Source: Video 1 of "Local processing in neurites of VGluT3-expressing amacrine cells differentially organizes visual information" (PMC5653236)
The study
The authors use two-photon calcium imaging in isolated, flat-mounted mouse retina to ask how the neurites of VGluT3-expressing amacrine cells (VG3-ACs), a type of retinal interneuron, handle visual information.

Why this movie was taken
It shows neurite signals during light and dark steps in spots of different size. Retinas are from VG3-Cre:Ai148 mice, which express the calcium indicator GCaMP6f mostly in VG3-ACs (brighter when calcium rises). Left: the visual stimulus, with the scan field as a red box; scale bar 100 µm. Spots 20 to 800 µm in diameter alternate 1.5 s ON and 1.5 s OFF for five cycles, sizes in random order. Middle and right: GCaMP6f at two depths of the inner plexiform layer (IPL; 0% is the inner nuclear layer border, 100% the ganglion cell layer border), labelled 37% and 57% in the frames, although the caption gives 24% and 53%; scale bars 5 µm. Below each: average normalized region-of-interest traces; time bar 2 s. Imaged at 9.5 Hz, played 2.5 times faster.

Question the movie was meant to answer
How does neurite calcium depend on stimulus contrast and spot size, and does this differ between the two depths?

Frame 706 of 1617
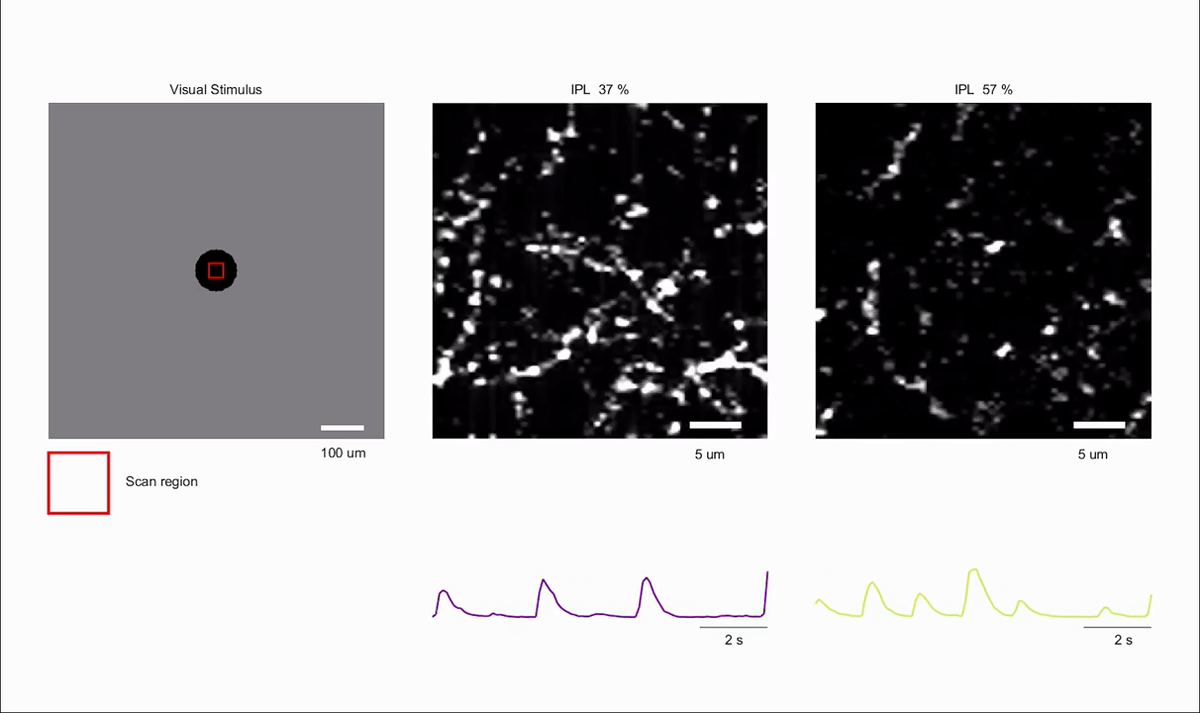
VG3-ACs are retinal interneurons whose neurites both receive synapses and release transmitter within the IPL. Other work shows that they are excited by ON and OFF bipolar cells, that inhibitory amacrine cells shape their responses, and that they release glutamate and glycine onto different targets. ON bipolar cells depolarize to light increments and OFF bipolar cells to decrements; the OFF type generally terminates in the outer IPL and the ON type deeper. Varying contrast and spot size therefore tests whether a VG3-AC pools these inputs or keeps them partly local, and how strongly the surround suppresses each depth.

Here a dark spot about 100 µm across covers the scan field, and the OFF response is beginning. GCaMP6f reports calcium along beaded neurite segments, densely at 37% and more sparsely at 57%, and both averages are rising, more steeply at 37%. Before this, 37% neurites gave one large transient per 3 s cycle, with barely a ripple between. At 57%, larger and smaller transients alternated roughly every 1.5 s, the larger falling in the gaps between the 37% peaks. That phase suggests OFF-dominated calcium at 37% and mixed, ON-favouring calcium at 57%. A longer pause in the traces probably marks a recent change of spot size.

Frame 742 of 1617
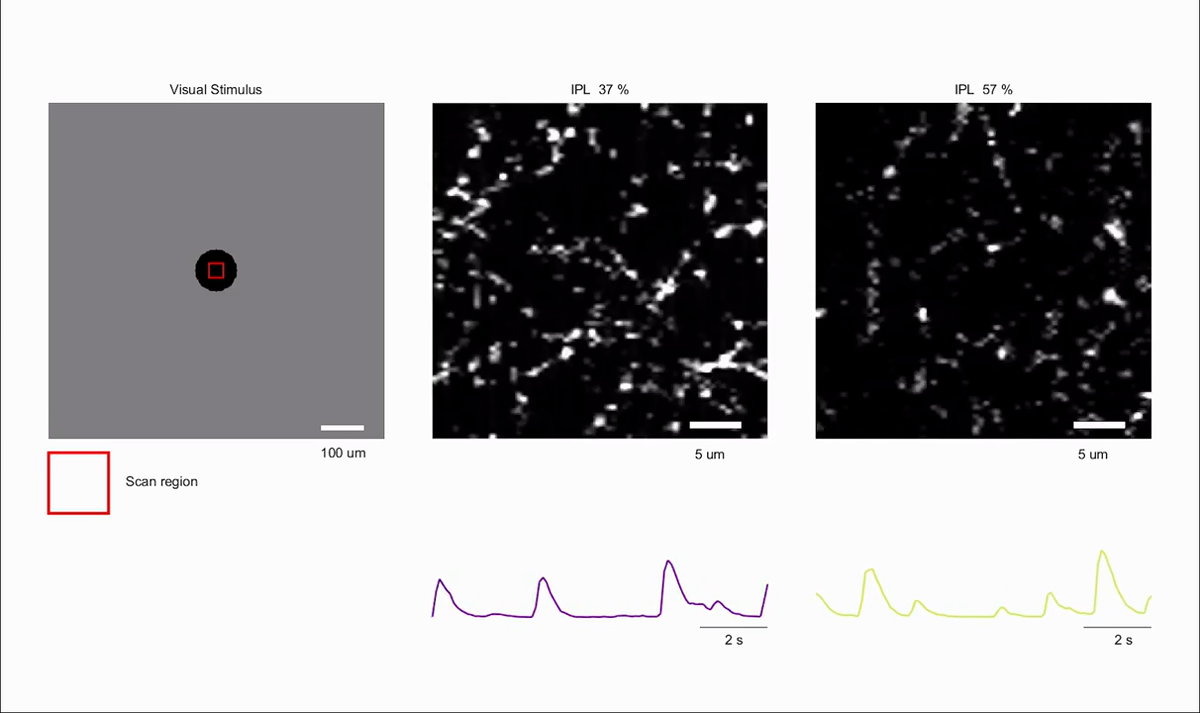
VG3-AC neurites at the two depths take turns carrying calcium over one full dark-light-dark cycle, confirming the earlier phase inference. The dark step drives a large transient at 37% and only a small one at 57%. When the spot turns white, neurites at 57% light up widely, giving the tallest peak in their trace, while those at 37% add only a small bump. The renewed dark step is now recruiting the 37% neurites again, many along the same beaded segments.

Both depths fall well before their step ends, so they signal mainly the change in contrast. Bipolar input probably relaxes and inhibition follows, while calcium is cleared; GCaMP6f slows the apparent decay. Each depth retains some response to its non-preferred step, so ON and OFF signals mix incompletely. Local bipolar input onto poorly coupled neurites would explain this, but these fields do not show whether both depths belong to the same cells. Spot size stayed constant, so surround suppression remains untested here.

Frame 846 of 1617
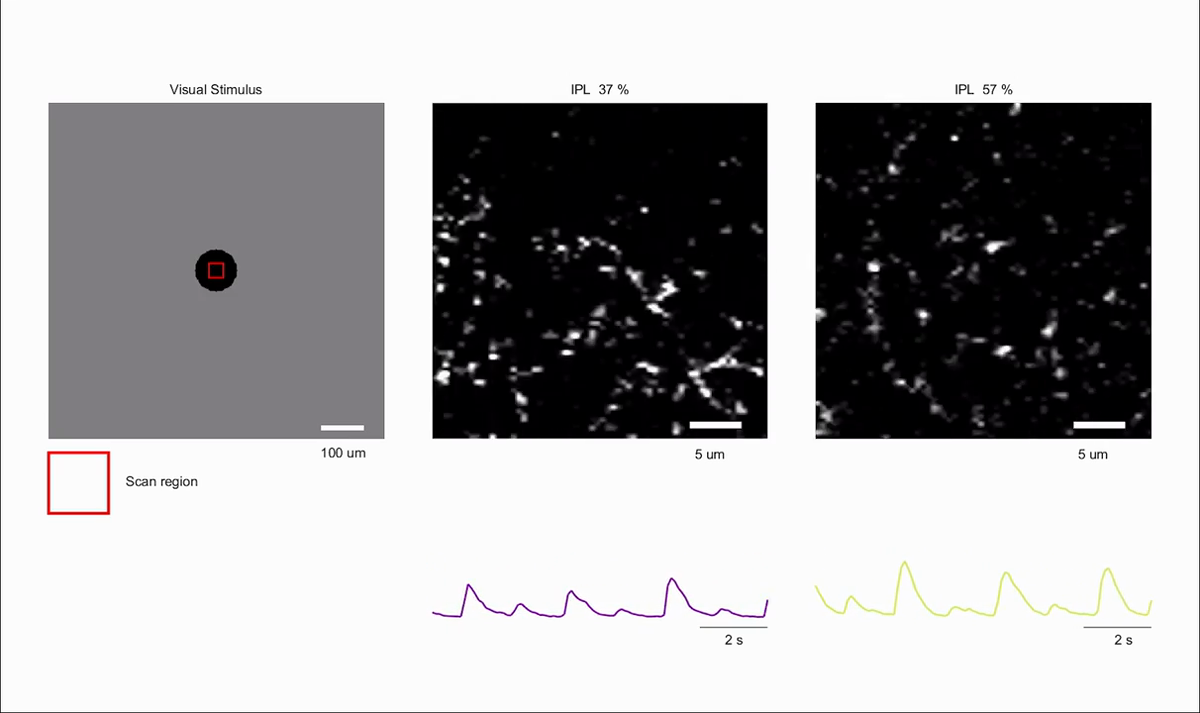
VG3-AC neurites keep the same division of labour through repeated cycles, but their calcium transients become smaller, so the retina is probably adapting to a stimulus of constant size. At 37%, the first dark step of this series gave the tallest peak, the next two were progressively smaller, and the fourth partly recovered. Light-driven peaks at 57% declined more modestly, and the minor, opposite-contrast bumps shrank at both depths. Depletion of bipolar ribbon-synapse vesicles, contrast adaptation or accumulating inhibition could each reduce the drive; the partial recovery argues against bleaching alone.

The dark step now starting recruits many of the same 37% branches as in earlier cycles, consistent with stable synaptic wiring. Their seemingly one-sided activation probably reflects line-by-line scanning of a rapid rise, not a wave through the arbor, since the previous dark step also appeared first on that side before the whole field lit up. Surround suppression is still untested.

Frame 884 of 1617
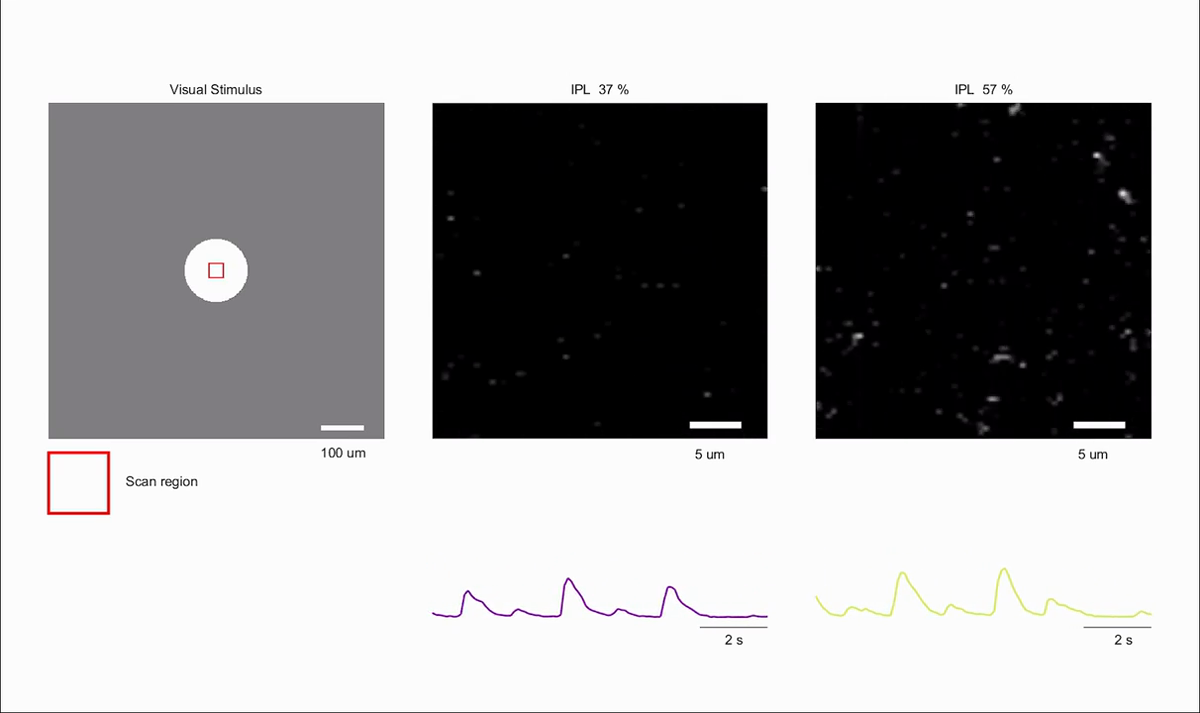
VG3-AC neurites return almost to baseline when the dark spot gives way to grey, then respond only weakly to a white spot about 150 µm across. The fifth dark step of the previous series still drove a sizeable transient at 37%, between the third and fourth in height, so OFF drive varies from cycle to cycle rather than steadily running down. After it, both traces stay flat through the grey interval.

White light now raises calcium mainly in scattered puncta at 57%, consistent with the ON bias there, but their average barely lifts and has already levelled off; 37% shows only a ripple. The larger spot may recruit more amacrine inhibition, onto either bipolar terminals or VG3-AC neurites. However, grey-to-white is a smaller step than dark-to-white, and the preceding dark-to-grey increment evoked no clear ON transient at 57% either. Surround suppression is therefore plausible, but the full-contrast reversals must test it.

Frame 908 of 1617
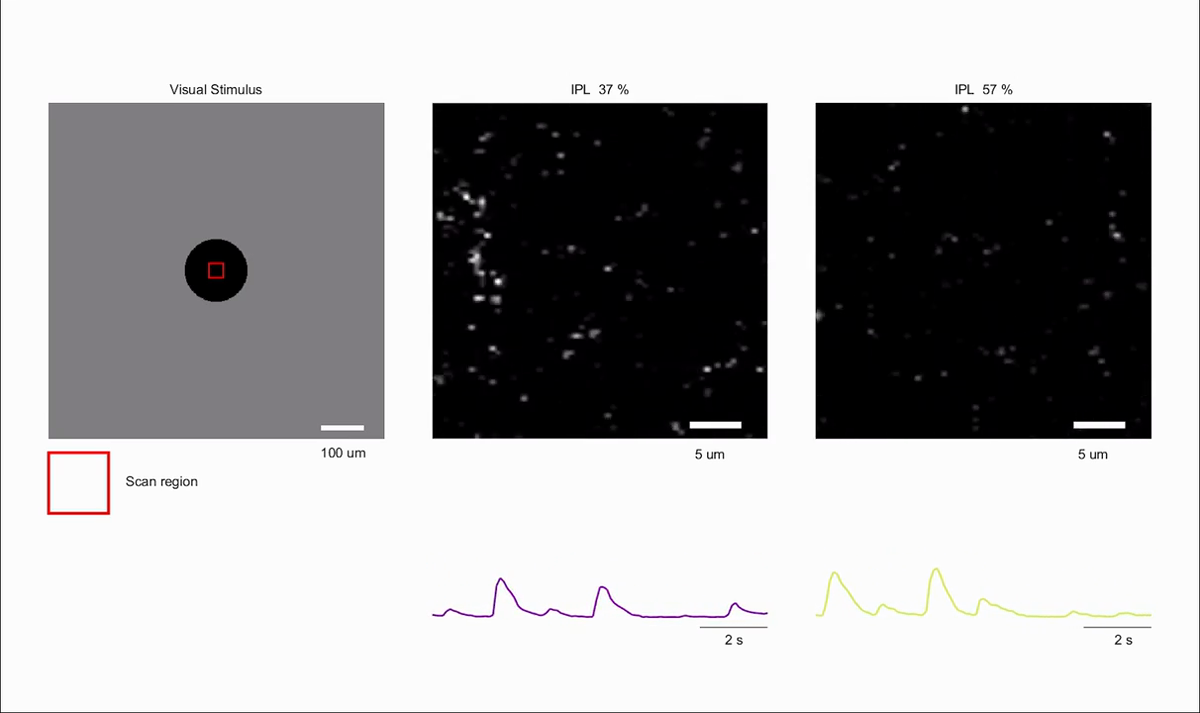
VG3-AC neurites at 37% still answer a light-to-dark step, but the 150 µm spot cuts their average calcium transient to about a third of the last two peaks with the 100 µm spot. This is the full-contrast reversal needed. Adaptation is an unlikely cause, since the response follows a quiet interval and the previous series began with its tallest peak. The result therefore favours surround suppression at 37%, though one trial cannot exclude cycle-to-cycle variation.

Many 37% branches light up soon after the step, then most fade over the next second. Relative to its lower peak, the average falls no faster than before: about 60% remains after half a second, against roughly 25 to 60% with the 100 µm spot. The larger spot therefore mainly limits how high calcium rises, as expected if amacrine inhibition, onto bipolar terminals or the VG3-AC neurites, acts on the excitation from the start. A local cluster of puncta stays active, holding the average slightly above baseline and suggesting that input or calcium clearance differs between neurite sites.

At 57%, the dark step evokes only a faint rise, smaller than its earlier opposite-contrast bumps. Its preferred ON response still needs the dark-to-white step.

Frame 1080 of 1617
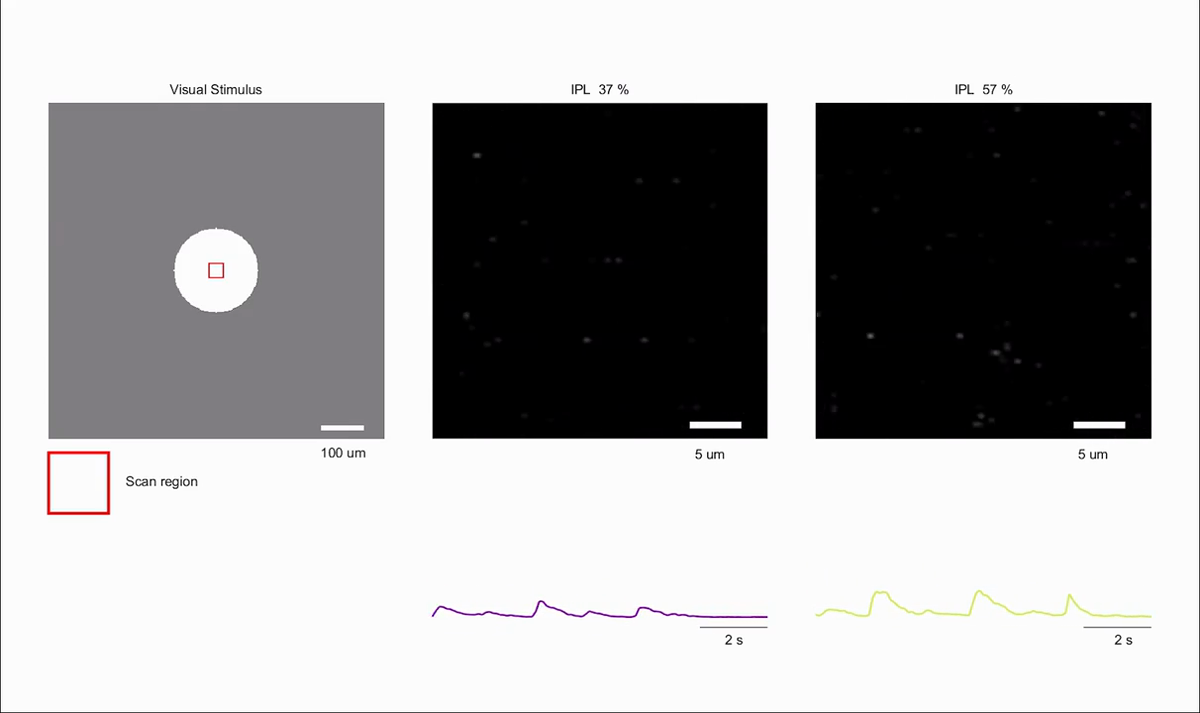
VG3-AC neurites stay suppressed throughout the 150 µm series, and both depths now show it. Dark-driven peaks at 37% are only about a quarter to a half as tall as the last ones with the 100 µm spot, and light-driven peaks at 57% about half. Repetition over several cycles makes chance variation unlikely, so the larger spot probably recruits amacrine inhibition, proportionally stronger at 37%. Contrast preference survives, so this inhibition weakens the responses without equalizing the depths.

Soon after the last dark spot gave way to grey, 57% neurites lit up widely and faded within about a second, while 37% stayed quiet. The half-step may have driven ON bipolar cells, but no burst followed the 100 µm series, and a similar one occurred in unbroken grey before any spot had been shown (frame 109). A recording restart, with the laser exciting ON pathways, is therefore at least as likely.

White light over about 200 µm then barely moved either average. Puncta at one edge of the 57% field glowed dimly at first, and one short segment flared about 0.75 s into the step and faded, suggesting local input with different timing between sites. Stronger surround inhibition or residual adaptation could explain the weak response; the coming reversals should help decide.

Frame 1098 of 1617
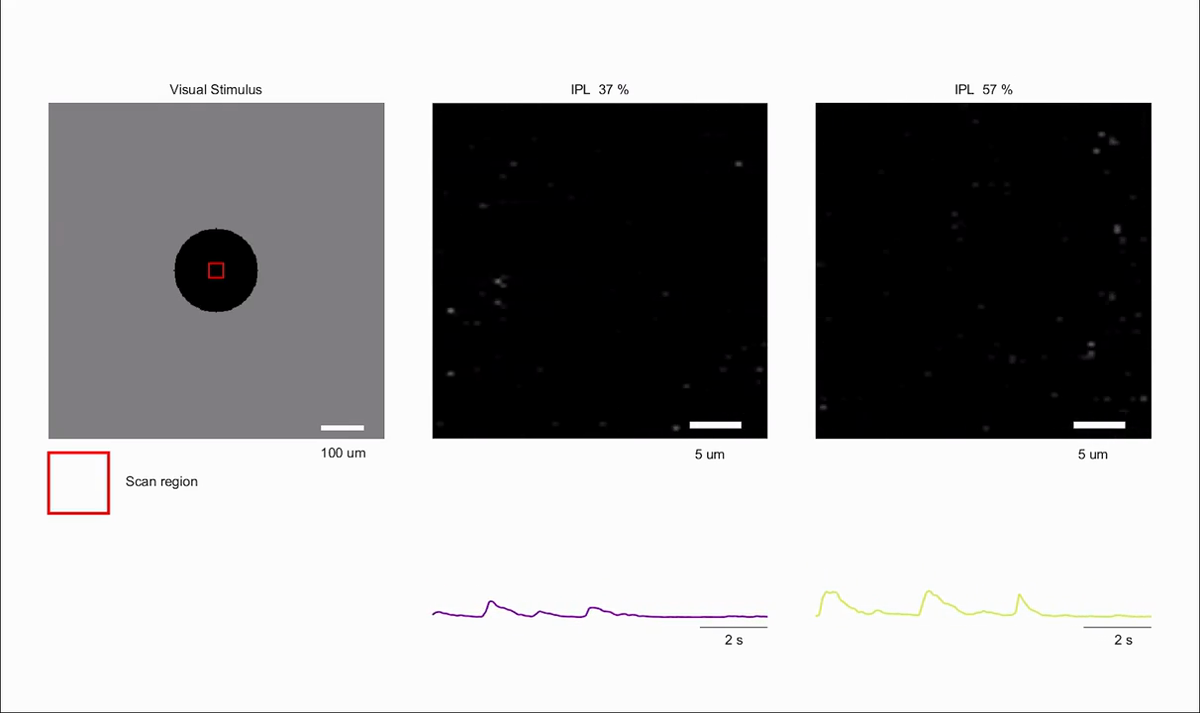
VG3-AC neurites at 37% now almost fail to answer their preferred stimulus. Through nearly the whole 1.5 s dark step of the roughly 200 µm spot, their average calcium barely leaves baseline, whereas the 150 µm spot still gave clear, if reduced, OFF peaks. This is a full light-to-dark reversal, so weak contrast cannot explain the loss. Stronger surround inhibition, onto bipolar terminals or the neurites themselves, is the likelier cause, although one trial cannot rule out adaptation.

Suppression leaves small islands of activity. At 57%, a short chain of puncta brightens within about half a second of the step and then fades, a local OFF response that hardly lifts the average. At 37%, a separate cluster peaks a few tenths of a second later and is dimming by the end. That lag is too long for line scanning within one image, so excitation or inhibition probably differs in timing between sites, which suggests weak coupling along the arbor. ON suppression at 57% awaits the dark-to-white step.

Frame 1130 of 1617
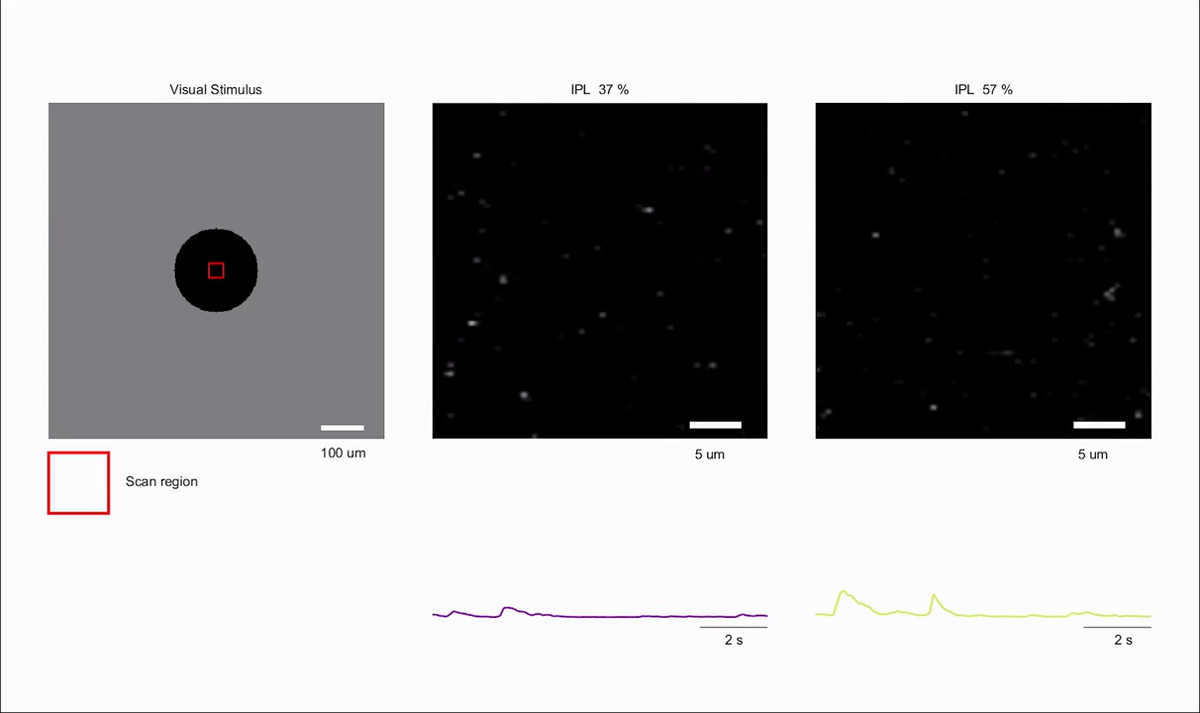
VG3-AC neurites at 57% now fail the test left open. The full dark-to-white step of the roughly 200 µm spot lifts their average calcium only slightly, to perhaps a sixth of the 150 µm peaks still visible in the trace. This is a full-contrast reversal, so weak contrast cannot explain the loss. Surround inhibition therefore probably restrains ON as well as OFF drive.

That inhibition is not uniform in its effect. A few 57% branches clustered at one edge of the field light up strongly as soon as the spot turns white, fall to about half within half a second and are nearly gone by the end of the step, while most neighbours show only faint puncta. Locally stronger bipolar input or weaker inhibition could spare them, and the calcium evidently does not spread far.

The next dark step evokes scattered puncta at 37% and a small bump in the average, slightly larger than the first dark step gave. This argues against progressive adaptation within this series, although the response remains well below the 150 µm ones.

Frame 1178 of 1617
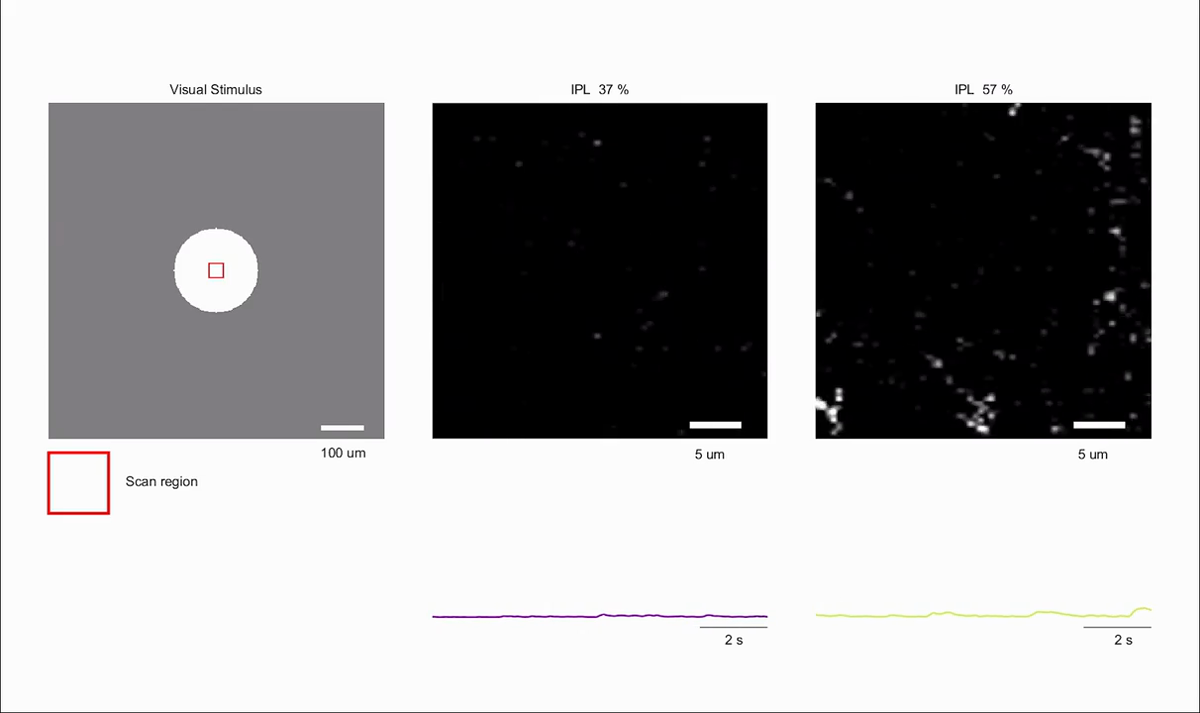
VG3-AC neurites at 57% still answer light mainly at the same few sites, so the local sparing from suppression is reproducible. Both white steps of the roughly 200 µm spot light up clusters along two edges of the field; the first time, the brightest ones hold near their peak for about half a second and are largely gone after a second. The latest average bump is the tallest ON response of this series, perhaps a third of the 150 µm peaks, which argues against progressive adaptation and leaves surround inhibition as the better explanation. Stable bipolar wiring or weaker local inhibition could favour these sites, though denser or more GCaMP6f-rich neurites could also stand out.

The sites differ in contrast preference: puncta along one edge also brighten weakly to dark steps, while the other cluster is nearly silent then, suggesting different ON-OFF mixtures.

At 37%, the intervening dark step evokes scattered puncta that fade within about a second and barely lift the average. This bump is no larger than the last, so that earlier increase was probably trial variation.

